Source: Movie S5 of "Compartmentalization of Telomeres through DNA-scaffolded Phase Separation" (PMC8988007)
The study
The authors purify human shelterin, the protein complex that binds telomeres, and study its behaviour in the test tube and in living cells.

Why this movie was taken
It is part of tests of how different molecules behave around shelterin droplets. There are no cells. Droplets made from 5.3 µM five-component shelterin (TRF1, TRF2, TIN2, TPP1, POT1) in physiological salt were settled for 10 min on a slide coated with short telomeric DNA with a single-stranded overhang. GFP-RPA (a single-stranded DNA-binding protein) and a 60-nucleotide TERRA (telomeric noncoding RNA) were then flowed in together. The movie caption gives 100 µM of each; the related figure gives 100 nM. Three greyscale panels show the same field: left RPA, middle TERRA, right shelterin, each by its own fluorescence. TIRF imaging, 200 ms exposure every 10 s. The printed clock, counted from adding RPA and TERRA, runs from 55 s to 3725 s. Scale bar 8 µm.

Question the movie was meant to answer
How are RPA and TERRA distributed inside and outside the shelterin droplets, and does this change over time?

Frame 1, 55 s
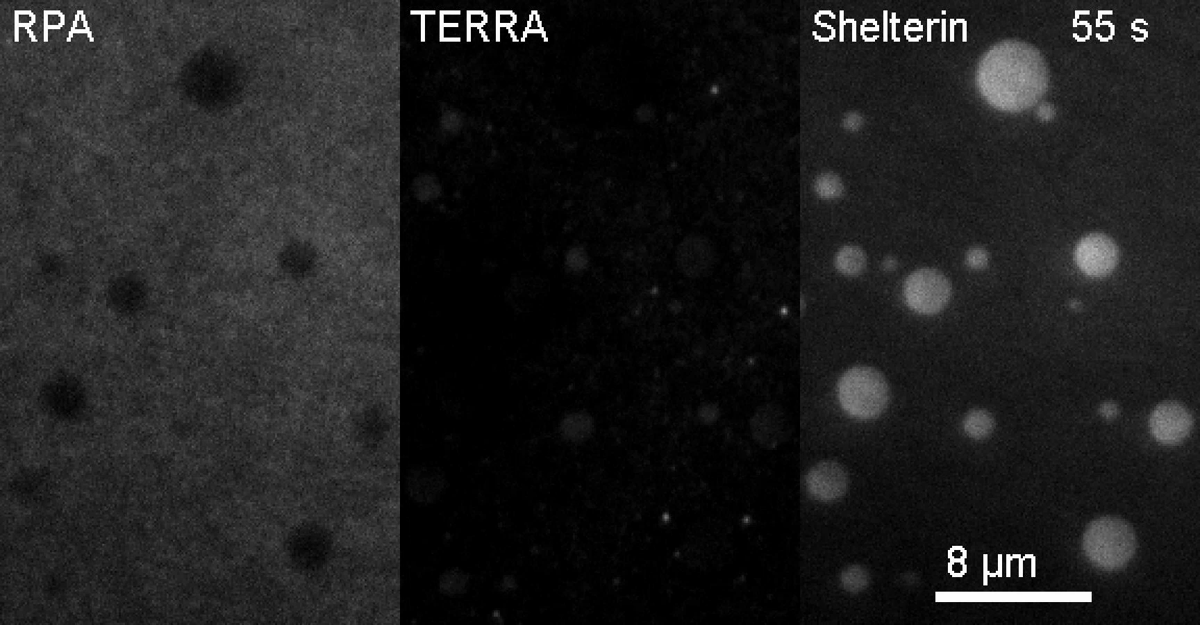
Shelterin normally coats telomeres: TRF1 and TRF2 grip the double-stranded repeats, POT1 (held by TPP1) binds the single-stranded overhang, and TIN2 links the two groups. In cells, RPA can compete for that overhang and help set off ATR damage signalling, whereas TERRA, the repeat RNA transcribed from telomeres, is known from other work to bind TRF2. Here purified shelterin has condensed into round droplets on telomeric DNA, and the experiment asks whether this phase admits both newcomers or discriminates between them.

At 55 s the droplets already discriminate. RPA fills the surroundings but is depleted where the larger droplets sit, leaving dark discs that match the shelterin signal; whether the outside RPA is dissolved or bound to overhangs on the slide cannot be told. The smallest droplets give shallow or no RPA dips, perhaps because surrounding solution contributes to their signal.

TERRA has begun to enter, faintly but above its surroundings. Several smaller droplets are clearer than the larger ones, and the largest shows almost none. That fits uptake from the droplet surface, with less volume to fill in small droplets, so loading is probably far from equilibrium. Scattered TERRA puncta outside droplets may be RNA stuck to the slide or small aggregates.

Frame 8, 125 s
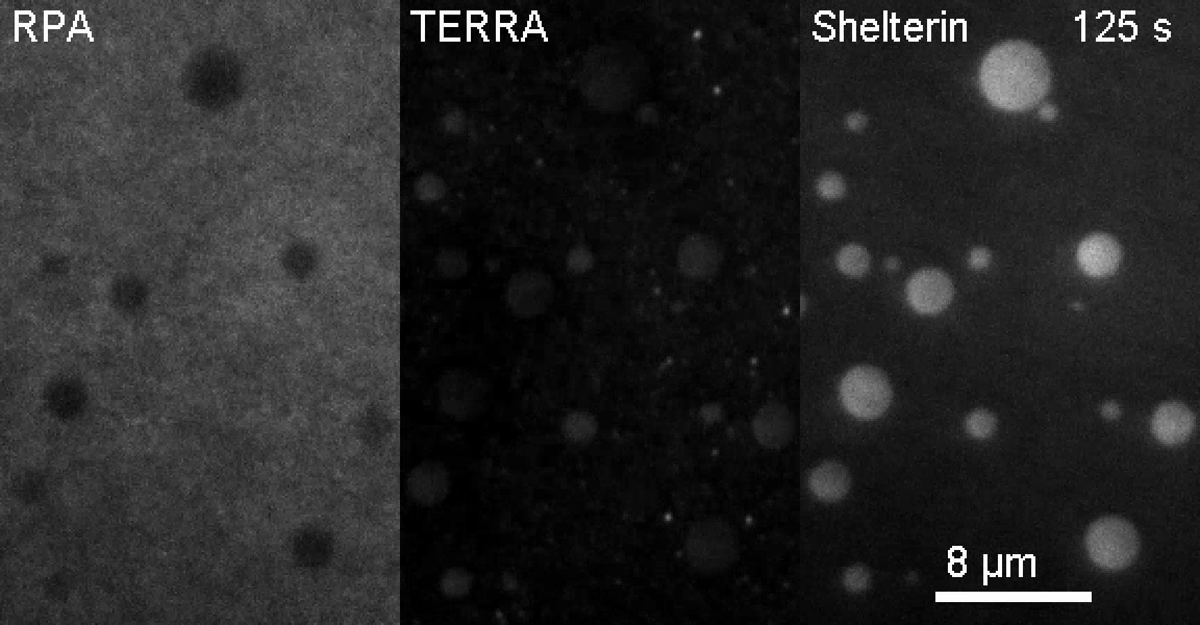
TERRA keeps loading into the shelterin droplets while RPA stays out. Medium-sized droplets that were barely visible at 55 s now stand clearly above their surroundings in TERRA signal, and even the largest, almost empty before, shows a faint, fairly even disc. The droplets brighten gradually, and the largest still lags, which supports the idea of entry through the surface into different volumes. Free RNA should cross a few micrometres in seconds, so uptake over minutes suggests that TERRA is slowed by repeated binding inside, perhaps to TRF2, or limited by supply from solution. No bright rim is evident, but TIRF samples mainly the droplet base and cannot settle which.

RPA signal outside rises by about a quarter, probably from continued mixing or binding to slide-bound overhangs. The signal over the droplets rises by a similar amount, so the step between outside and inside is as large as before and the droplets remain dark. Most shelterin droplets keep their size and brightness, so neither newcomer has visibly dissolved or remodelled them: the phase is admitting TERRA selectively while staying intact.

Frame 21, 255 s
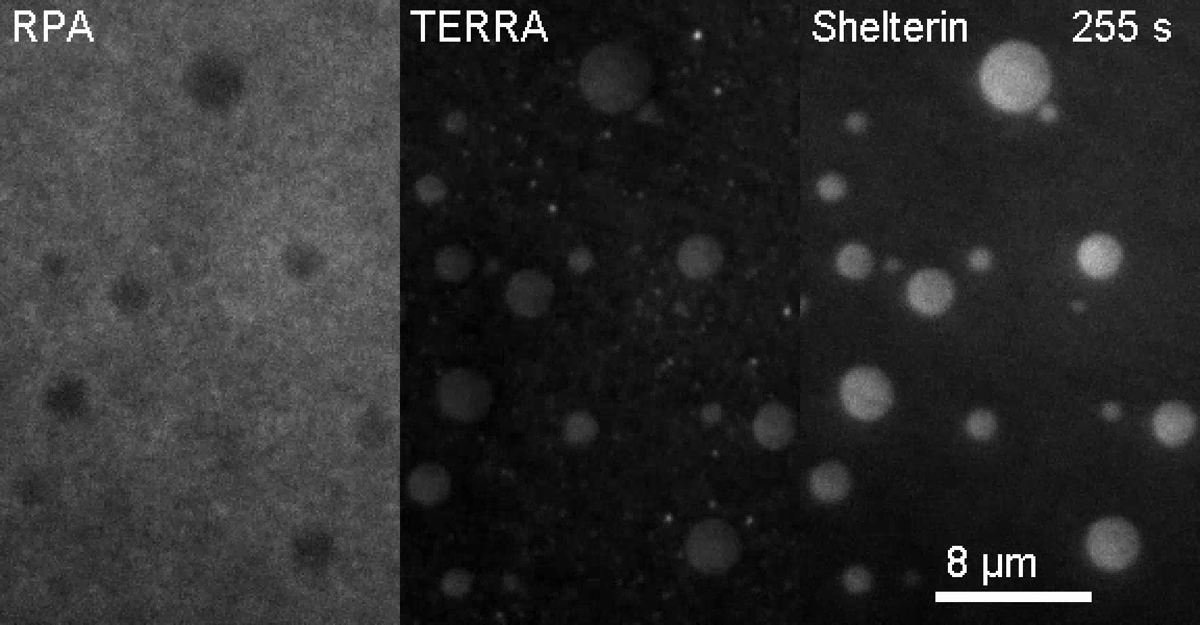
TERRA loading now reaches through the larger shelterin droplets. The biggest one, barely visible at 125 s, has become a clear disc with about three times its earlier TERRA excess, and the medium-large droplets roughly double theirs, while the smallest gain only about a fifth to a quarter. Small droplets still hold two to three times more TERRA per shelterin than the biggest, as expected if the same phase fills through its surface and large volumes catch up late. TERRA follows the shelterin profile without an extra rim or core, so it probably redistributes within the droplets as it accumulates.

RPA exclusion is starting to weaken. Droplets remain darker than their surroundings, but the dips become shallower together: the largest droplet has gone from about half of the outside signal at 125 s to about two thirds. Some RPA may be entering slowly, or finding overhangs beneath the droplets. TERRA fluorescence leaking into the RPA channel is a weak explanation, because TERRA puncta on the slide show no matching RPA rise. Most shelterin droplets keep their size and brightness, so the weaker exclusion does not come from visible dissolution. One medium-small droplet is the exception: its footprint has widened from about 1.65 to 1.85 µm since the start, probably as it settles or spreads on the slide.

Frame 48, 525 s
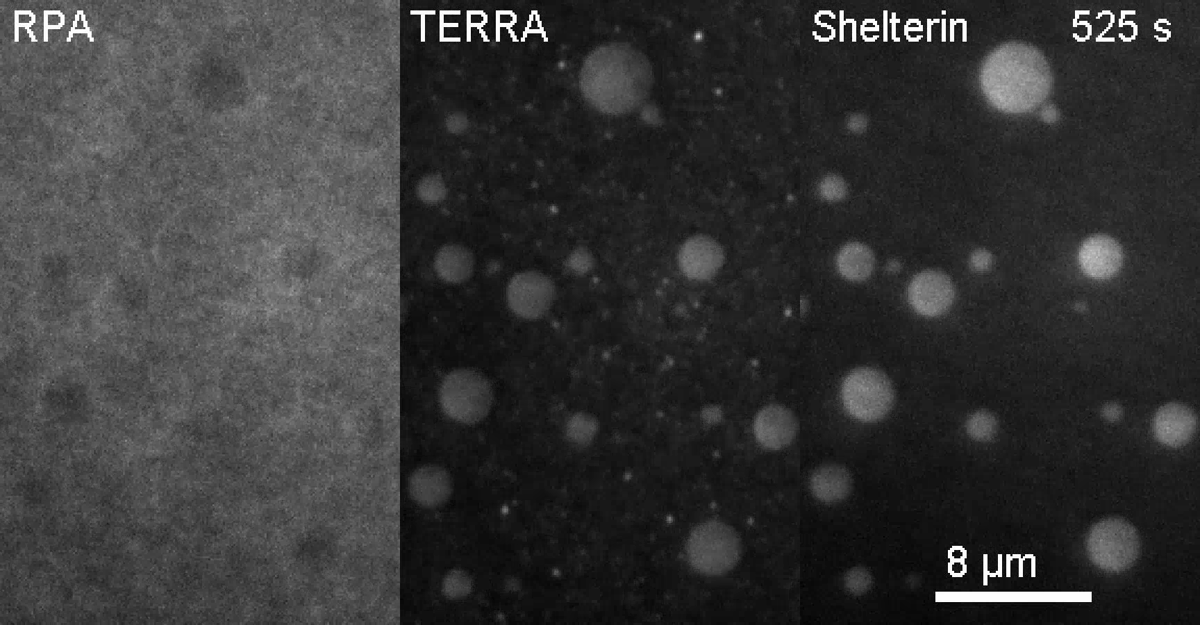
TERRA is still accumulating throughout the larger shelterin droplets, and the early size order has now reversed. The largest droplet, last to load, has doubled its TERRA excess since 255 s and matches or exceeds many small ones, which gain more slowly, by about a quarter. TERRA signal is coming to resemble shelterin's own pattern, in which small droplets are also dimmer, so the droplets are converging on a similar amount of RNA per shelterin, although the small ones still hold more. This strengthens the idea of one phase filling at size-dependent rates. Many TERRA puncta outside stay in place for minutes, favouring RNA held on the slide over freely drifting aggregates.

RPA contrast keeps fading: small dips are nearly lost and the largest droplet is now about one sixth darker than its surroundings. Those surroundings brighten by roughly a seventh over this interval, but the signal over the largest droplet rises by nearly half. RPA is therefore approaching parity, not yet enrichment. New TERRA puncta as bright as the droplets appear on the slide without any RPA rise at the same spots, so leakage of TERRA signal cannot account for the fading dips, and RPA does not obviously coat TERRA by itself. Slow entry into the phase, or binding to overhangs under it, fits better. The droplets remain intact; the medium-small one that was widening has reached about 2 µm.

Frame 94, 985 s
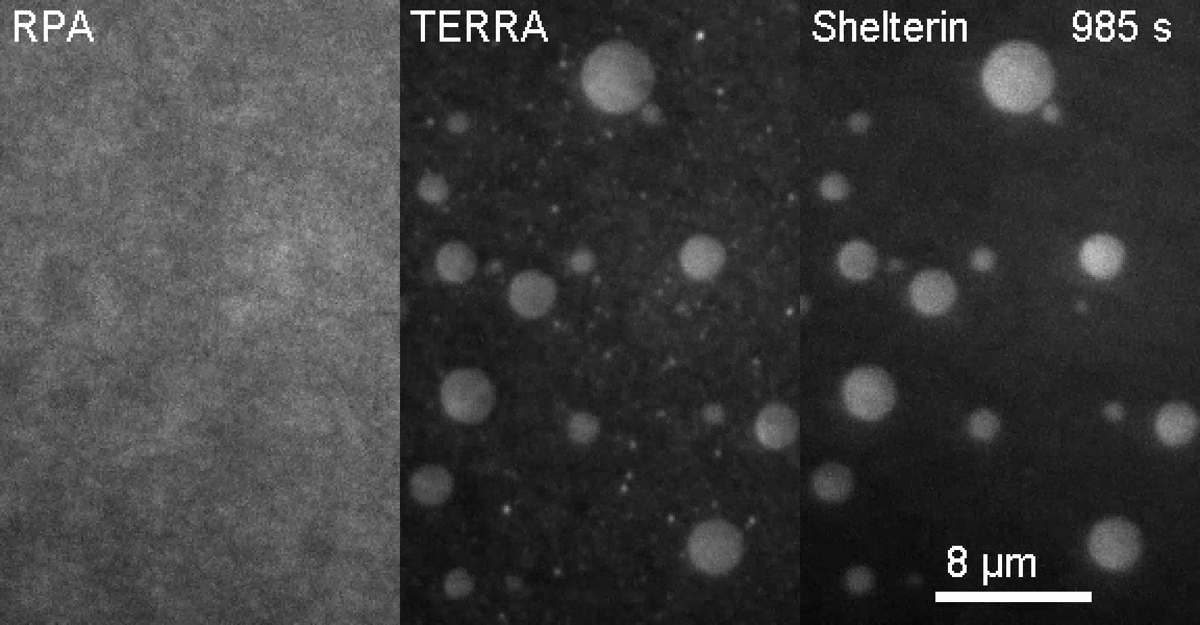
RPA exclusion is fading but not yet gone: the smaller shelterin droplets have reached parity with their surroundings, the largest is still about 7% darker and two medium-large droplets about 9 and 16% darker. RPA contrast thus disappears in roughly the size order in which TERRA loaded, which fits a slow exchange through the droplet surface. A thin rim of RPA signal, slightly above the outside, now borders the largest droplet while its centre stays dark, and a weaker one borders a medium-large droplet. RPA may be penetrating inward from the edge, or collecting at the droplet surface or where the droplet meets the DNA-coated slide. TERRA shows no such rim, so the two newcomers do not enter in the same way.

TERRA excess grows by almost half in the largest droplet since 525 s and by roughly 15 to 35% in most others, so loading continues but is slowing as the phase probably nears balance with the solution. Shelterin droplets do not fuse or dissolve, so RPA's loss of exclusion needs no visible collapse of the condensate.

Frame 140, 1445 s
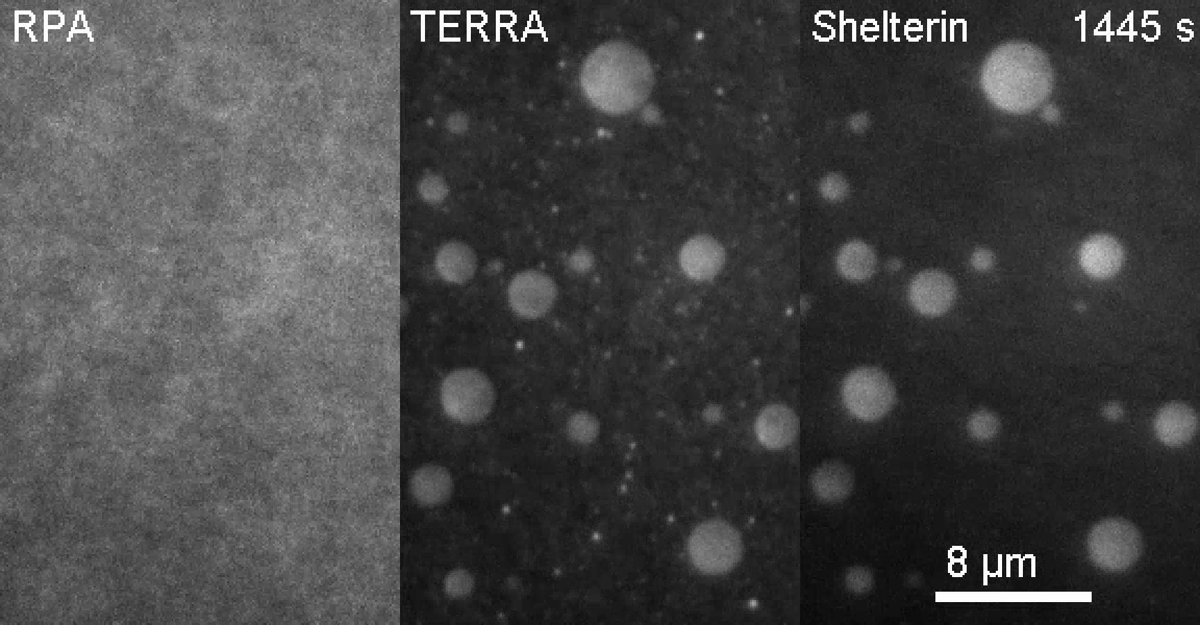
TERRA has nearly reached its plateau in the shelterin droplets, while RPA is closing the last of its exclusion from the edge inward. TERRA excess rises by only about a tenth in the largest droplet over these nearly eight minutes and by less in most others, so entry and escape are probably close to balanced, although slow RNA gain offset by bleaching would look the same.

RPA over the largest droplet now averages the same as outside, but unevenly: a ring along the droplet edge stands about a tenth above the surroundings, and the centre only equals them. Two medium-large droplets are still about 5% darker than outside. One of the smallest droplets behaves differently and gains a compact RPA focus, up to about 17% above its surroundings, so at least one droplet is passing parity. RPA carried in on TERRA is not well supported: TERRA puncta on the slide draw no detectable RPA, and in other work matched RNA, unlike single-stranded DNA, was not enriched in RPA condensates [PMC10113159]. Single-stranded DNA in or under the droplets is a likelier partner.

New TERRA puncta appear outside the droplets while many older ones stay put, consistent with RNA or small aggregates still landing on the slide. Shelterin droplets do not fuse, even fully loaded neighbours, and show no sign of dissolving.

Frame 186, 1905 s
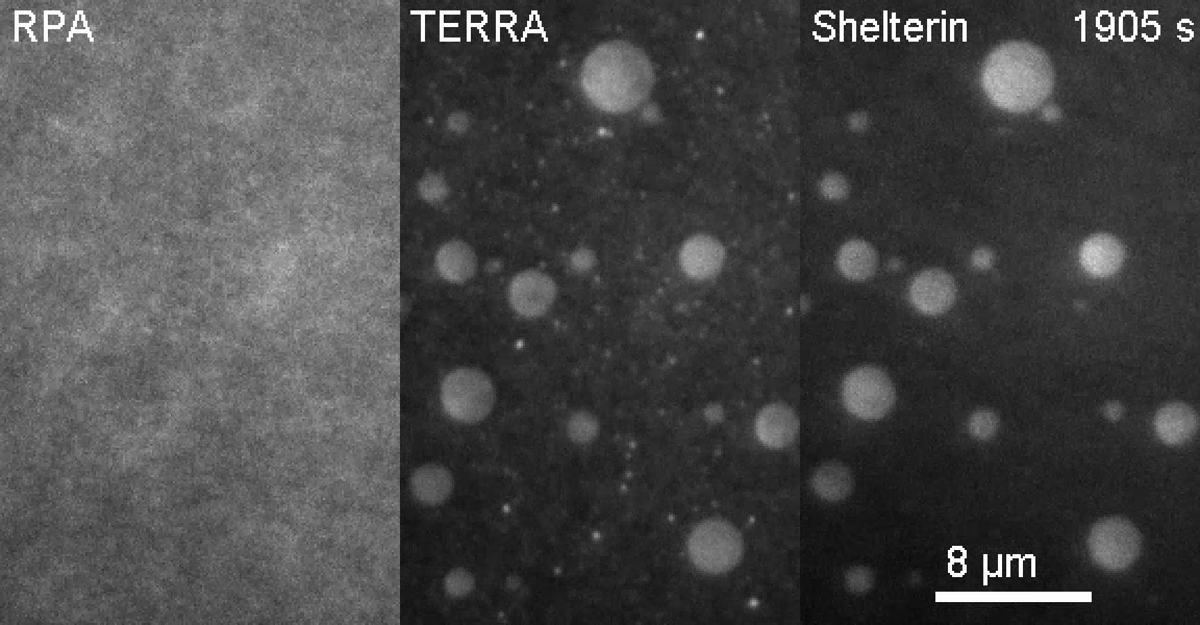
RPA begins to pass parity in the shelterin droplets while TERRA holds steady. RPA signal over the largest droplet is now about 3% above its surroundings, still strongest as an arc along the edge, and a medium-large droplet is about 6% above. The RPA focus in one of the smallest droplets has grown into the clearest RPA spot in the field. Other large droplets are at about parity, and one remains a few per cent darker. RPA thus keeps rising although TERRA is flat, so a constant leak from TERRA could not produce the change, and slow RPA entry or capture at the droplet base is likelier.

TERRA stays concentrated inside at almost unchanged levels, a second flat interval that strengthens the case for balanced entry and escape, though bleaching could still hide slow gain. The brighter, elongated RPA patch beside a medium-sized droplet has been there from the start, so it is probably uneven illumination, not RPA partitioning.

Shelterin droplets neither grow nor shrink visibly, and the small droplet beside the largest stays separate. Anchoring to the slide may keep neighbours apart, but slow material is an equal candidate: in another movie of this study, touching shelterin droplets stick together and round up poorly over minutes.

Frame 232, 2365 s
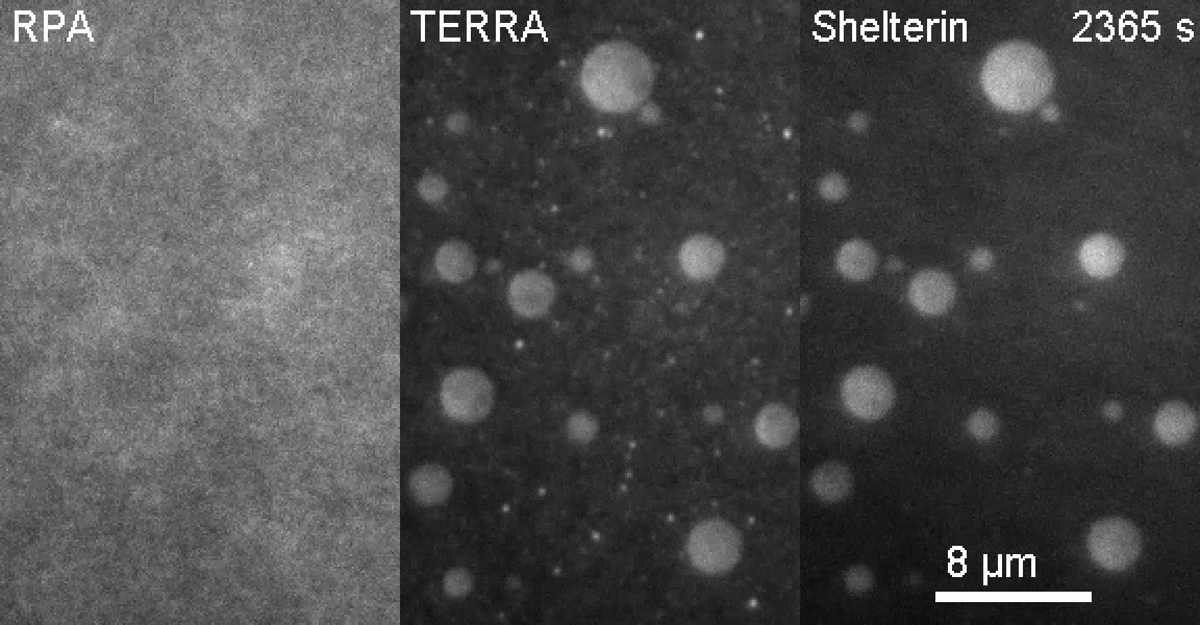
RPA continues to accumulate slowly in the shelterin droplets, on top of an unchanged TERRA load. The largest droplet is now about 5% above its surroundings in RPA signal, one medium-large droplet about 10%, and two others about 3%. In two of these the RPA had been strongly excluded at first, so the phase has turned from keeping RPA out to weakly favouring it. The slow rise after exclusion suggests that RPA binds inside or beneath the droplets as sites become accessible, perhaps single-stranded overhangs that POT1 releases from time to time, but the movie does not show what RPA is bound to. Compared with TERRA, the enrichment is very small.

TERRA remains evenly concentrated inside large and small droplets alike, with no measurable gain or loss. Several long-lived TERRA puncta on the slide also keep roughly their brightness, so bleaching is probably modest, and balanced entry and escape becomes the likelier reason for the plateau. New puncta still appear outside the droplets, so some RNA seems to be landing on the slide. Shelterin droplets keep their size and spacing.

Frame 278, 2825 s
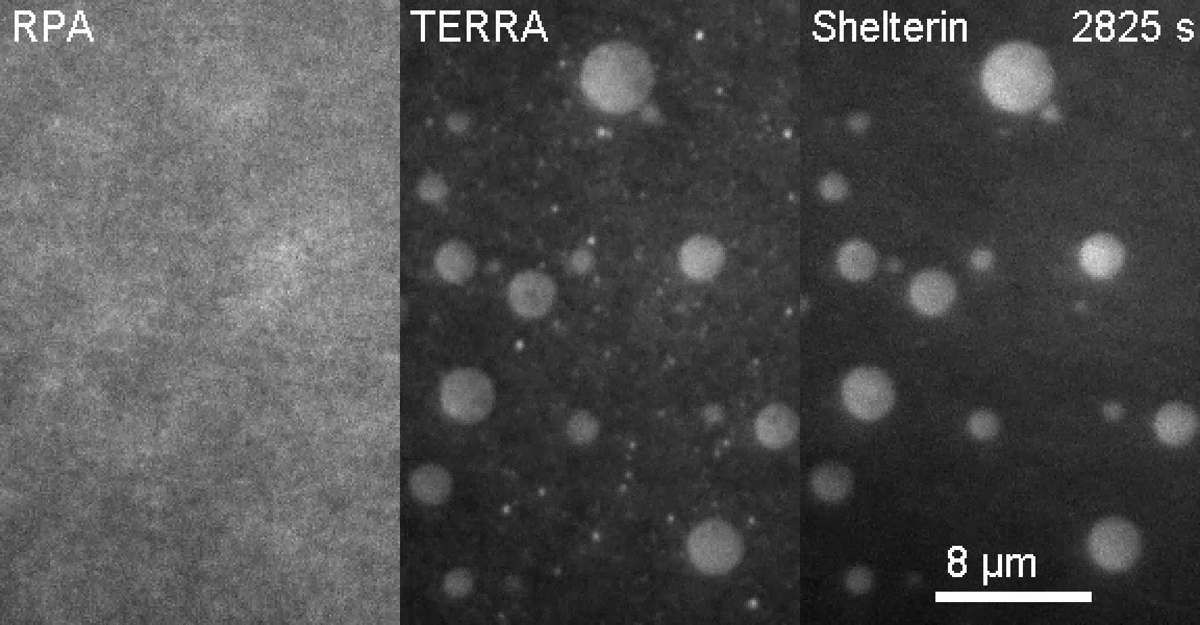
The shelterin droplets now hold RPA slightly above its surroundings in most of the larger droplets, while TERRA stays at its plateau. The largest droplet is about 6% above outside, three other large droplets roughly 6 to 11% and one about 3%, and the medium-large droplet that stayed dark longest has only just come level. The largest droplet's interior has nearly caught up with its edge, so the earlier RPA ring is filling into a faint disc, as expected if RPA works its way inward. Fixed mottling of about 4% limits the reading of any single droplet, but the steady rise at the same places is not mottling.

The brighter RPA patch overlaps the medium-sized droplet with the brightest shelterin signal, yet extends beyond it. TERRA background is also slightly raised nearby, so uneven illumination is probably a larger contributor than local RPA binding. Surroundings keep brightening slowly in all three signals, shelterin's included, so that part may be instrumental or material settling on the slide.

Most TERRA puncta stay put and new ones still appear, while the droplets no longer visibly gain. Neighbouring shelterin droplets stay separate and keep their size, so long-term TERRA loading has not visibly dissolved or coarsened the phase.

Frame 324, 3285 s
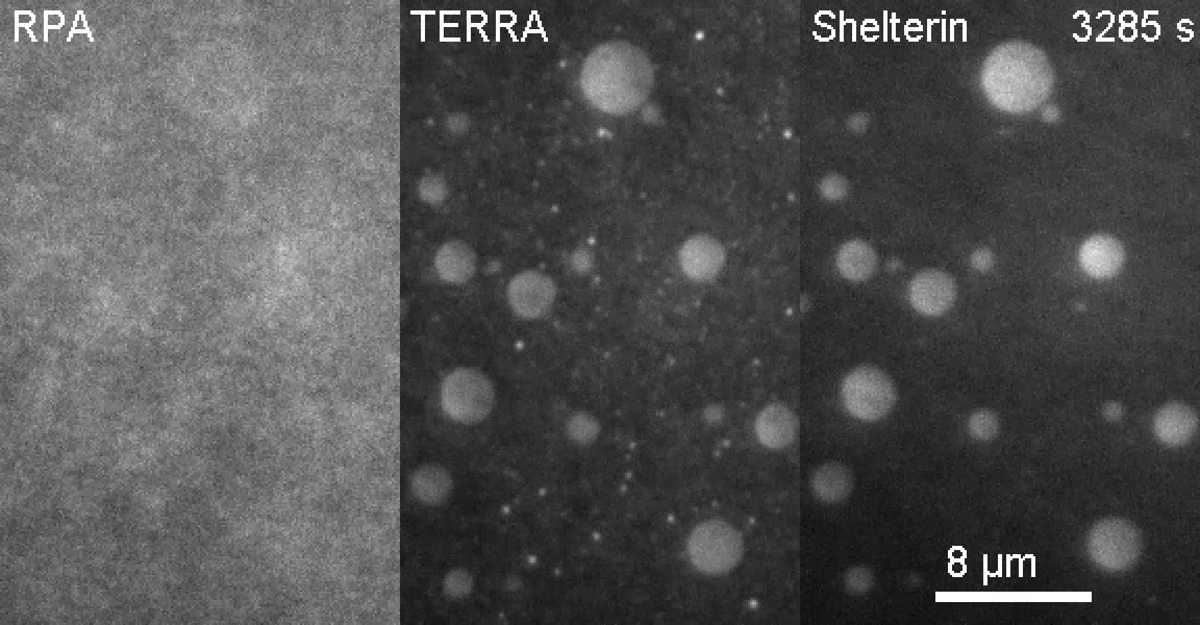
RPA is now weakly but measurably enriched in most of the larger shelterin droplets, while TERRA stays at its plateau. A faint, round RPA disc fills the largest droplet at about 8% above its surroundings. Four other medium-large droplets stand about 4 to 11% above theirs, and the small droplet with the RPA focus about 14%. Several others, including some small ones, sit at parity, so the gain is uneven; these small differences are near the fixed mottling for any one droplet, but the matching trend in many is not. The rise is slower than before, so RPA may be approaching its own balance.

TERRA levels in the droplets barely change, and TERRA puncta on the slide give no RPA signal, so leakage does not explain the RPA rise. Slow RPA binding to single-stranded DNA in or under the droplets is the simplest reading, with RPA held by shelterin itself as an alternative. Either way, shelterin droplets concentrate TERRA far more strongly than RPA.

Shelterin droplets keep their size and spacing, so the late RPA entry has not visibly disrupted the phase.

